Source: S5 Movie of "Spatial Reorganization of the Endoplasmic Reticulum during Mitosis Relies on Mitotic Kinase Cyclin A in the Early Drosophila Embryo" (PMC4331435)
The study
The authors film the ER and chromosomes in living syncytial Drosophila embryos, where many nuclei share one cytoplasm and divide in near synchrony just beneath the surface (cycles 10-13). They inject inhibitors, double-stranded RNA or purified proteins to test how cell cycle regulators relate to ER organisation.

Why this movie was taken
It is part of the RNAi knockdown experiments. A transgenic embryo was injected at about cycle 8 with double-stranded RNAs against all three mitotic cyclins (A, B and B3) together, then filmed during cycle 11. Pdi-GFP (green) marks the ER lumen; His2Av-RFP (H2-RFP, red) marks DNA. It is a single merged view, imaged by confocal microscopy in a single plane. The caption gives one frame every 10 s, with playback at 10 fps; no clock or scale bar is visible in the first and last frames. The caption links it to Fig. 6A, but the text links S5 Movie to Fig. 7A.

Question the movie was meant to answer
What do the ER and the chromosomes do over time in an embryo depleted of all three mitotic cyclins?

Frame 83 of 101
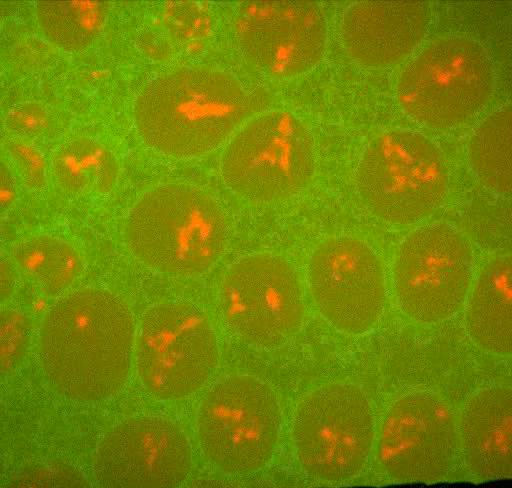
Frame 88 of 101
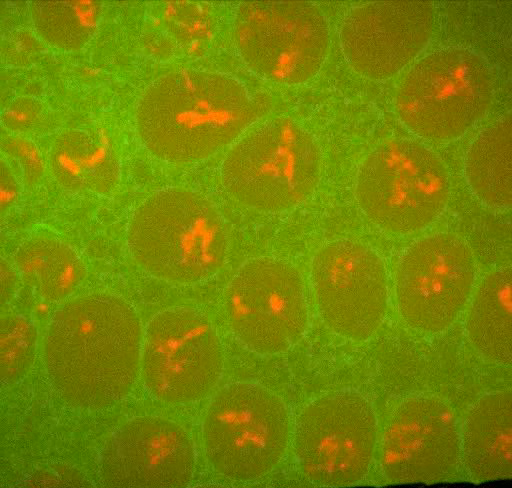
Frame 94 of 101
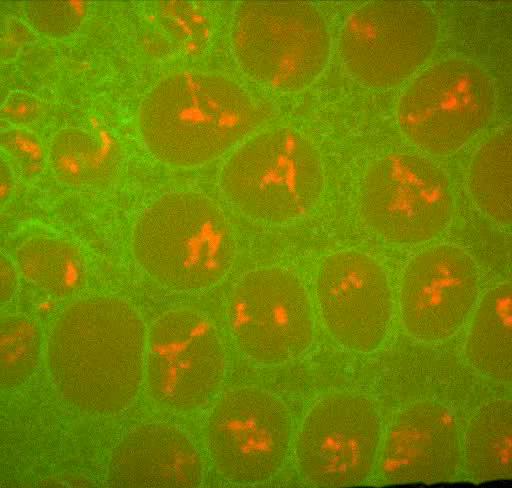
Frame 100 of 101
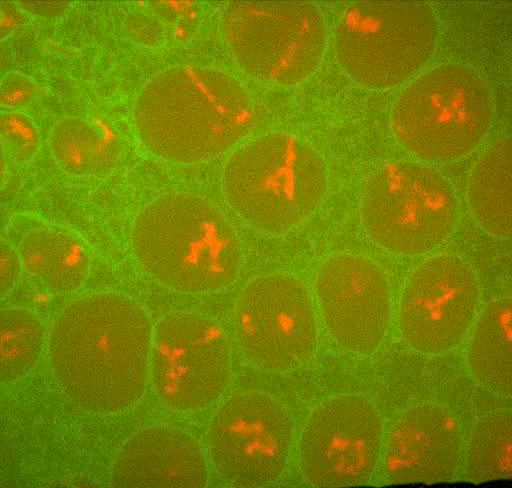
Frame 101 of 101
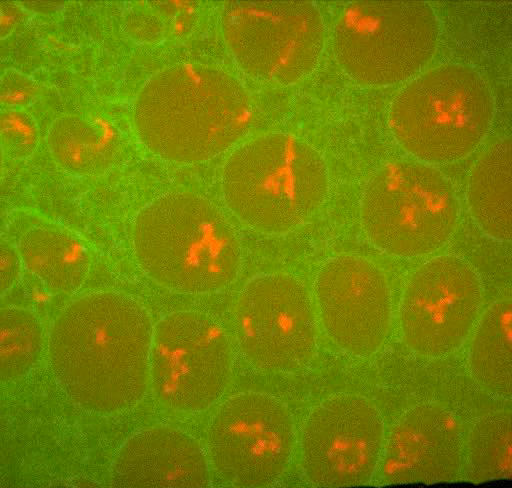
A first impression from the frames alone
A one-sided, layered ER band grows beside a small nucleus in the arrested embryo. Seen: a faint Pdi-GFP arc brightens from about frame 86, lengthens and becomes a layered, diagonal band extending past the nucleus by frames 95-101, with no matching band opposite. Large nuclei keep only thin rims. Inference: strong ER remodelling can occur without visible mitosis. Candidates are stacked sheets, an envelope fold, ER gathered by detached or extra centrosomes, and alignment by the local shear or stretching that begins at about the same time. Centrosome duplication can continue in cyclin-depleted embryos (established), which makes a microtubule-organised cause reasonable but untested.

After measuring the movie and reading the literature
One-sided membrane band beside a misshapen nucleus
In one stalled fly embryo, a bright strip of membrane lengthens on one side of 1 small misshapen nucleus, but because that nucleus moves and changes shape within a single optical slice, we cannot tell whether the strip is built or merely comes into view.

What cannot be tested comes first. There is one triple-knockdown movie, one focal plane and no microtubule or centrosome marker, so the cause of this structure is untested.

What is seen is narrow: at 1 of 13 nuclei measured at frame 101, ER brightness piles up on one side. Scaled to nuclear contrast, that nucleus has 328 bright pixels on one side and none opposite, against at most 109 at 4 other small nuclei and 104 at 8 large ones; in the S3 drug arrest 0 of 28 measurements shows any. At the loosest threshold two large nuclei exceed it, so the distinction is brightness rather than extent. Growth over frames 80-101 holds at all three thresholds and with a fixed-ratio rule, but a different baseline gave no growth between 95 and 101. Saturation and spliced frames are excluded.

The first account needs correcting. The nucleus already carried a one-sided rim in frames 44-66. The line is mostly single, not layered. Fainter strands lie elsewhere in the same corner.

Was membrane gathered, or revealed? The optical section certainly changes: one chromatin body fades, the other brightens, the nuclear section grows 40%, and local flow reverses. Three landmark nuclei independently confirm a 16% local area increase. Yet the timing is poor: band area is nearly flat while the chromatin fades (85-91), most growth comes later, the chromatin partly returns, and frame-to-frame changes do not correlate. Sharpness barely changes. I therefore hold 'revealed and slightly stretched' at only 45%, ER gathering at 30% and a centrosome-driven version at 15%. Stretch of about 1.2x is too small alone.

Escape into mitosis is less likely. Histone stays enriched in the nucleoplasm (1.18 to 1.12), whereas after Cyclin A injection the median drops to 1.0, and ER there forms focal clusters, as also after Cyclin B.

The paper does not report the band. Fig 7A is a central crop that leaves it out, and the text describes blocked ER reorganisation. The nearest paper opened, PMC7608951, already reports chaotic cytoplasm and extra centrosomes after cyclin RNAi; PMC4967450 describes interphase ER sheets joining the nuclear envelope. Only the one-sided ER line itself is new.

Verdict: a real but single event, partly as described, cause unresolved. It does not overturn the paper's general arrest. A z-stack time series with a centrosome marker would decide.

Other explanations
1) Real ER gathering or sheet formation without envelope breakdown, microtubules not specified: about 30%. For: growth exceeds stretch, timing does not follow chromatin loss, 1 of 13 nuclei stands out. Against: section changing, no z data, earlier rim.
2) The same driven by extra or detached centrosomes: about 15%. For: cyclin RNAi embryos reach about eight centrosomes per nucleus (PMC7608951). Against: a long smooth line, not a focal cluster as in S6 or S5 Fig B. Untested.
3) Local escape into mitosis: about 8%. For: rims sharpen around many nuclei and chromatin condenses; S5 Fig B shows indented nuclei and bright ER after Cyclin B. Against: nucleoplasmic H2-RFP stays at 1.18 (80) and 1.12 (101) of cytoplasm in this nucleus, whereas the S6 median falls from 1.27 to 1.0; the small decline is not zero.
4) Strain alone: about 2%.
5) Noise or display artefact: excluded.

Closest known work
Nearest opened: PMC7608951 (passages). Same: cyclin RNAi arrest in syncytial embryos, with chaotic cytoplasmic movement and about eight centrosomes per nucleus. Differs: no ER band in the passages read. Left as new: only the one-sided ER line at 1 nucleus.
PMC4967450 (opened passages): stacked ER sheets (annulate lamellae) parallel to and joining the interphase nuclear envelope in normal embryos; a known source of such membrane, but seen by EM and as foci.
PMC4331435 (source, opened): one-sided ER clusters beside indented nuclei after cyclin injection, with mitotic entry.
PMC6932760 (opened passages): microtubule-dependent ER reticulon at mitotic poles; recalls ER defects only after 15-20 min of arrest.
PMC9671068, PMC10690056: abstracts only; ER at mitotic spindle poles.

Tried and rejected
Saturation, duplicate frames, bleaching: none explains it. Strain alone: too small. Fixed-ratio rim and one-sidedness comparison with S3: rejected because movies differ in contrast; replaced by a check. Global ridge ranking: edge vignetting. Refocus seen as a sharpness change: not found. Chromatin loss timed with band growth: not supported. Centrosome or microtubule cause: no marker, cannot be run.

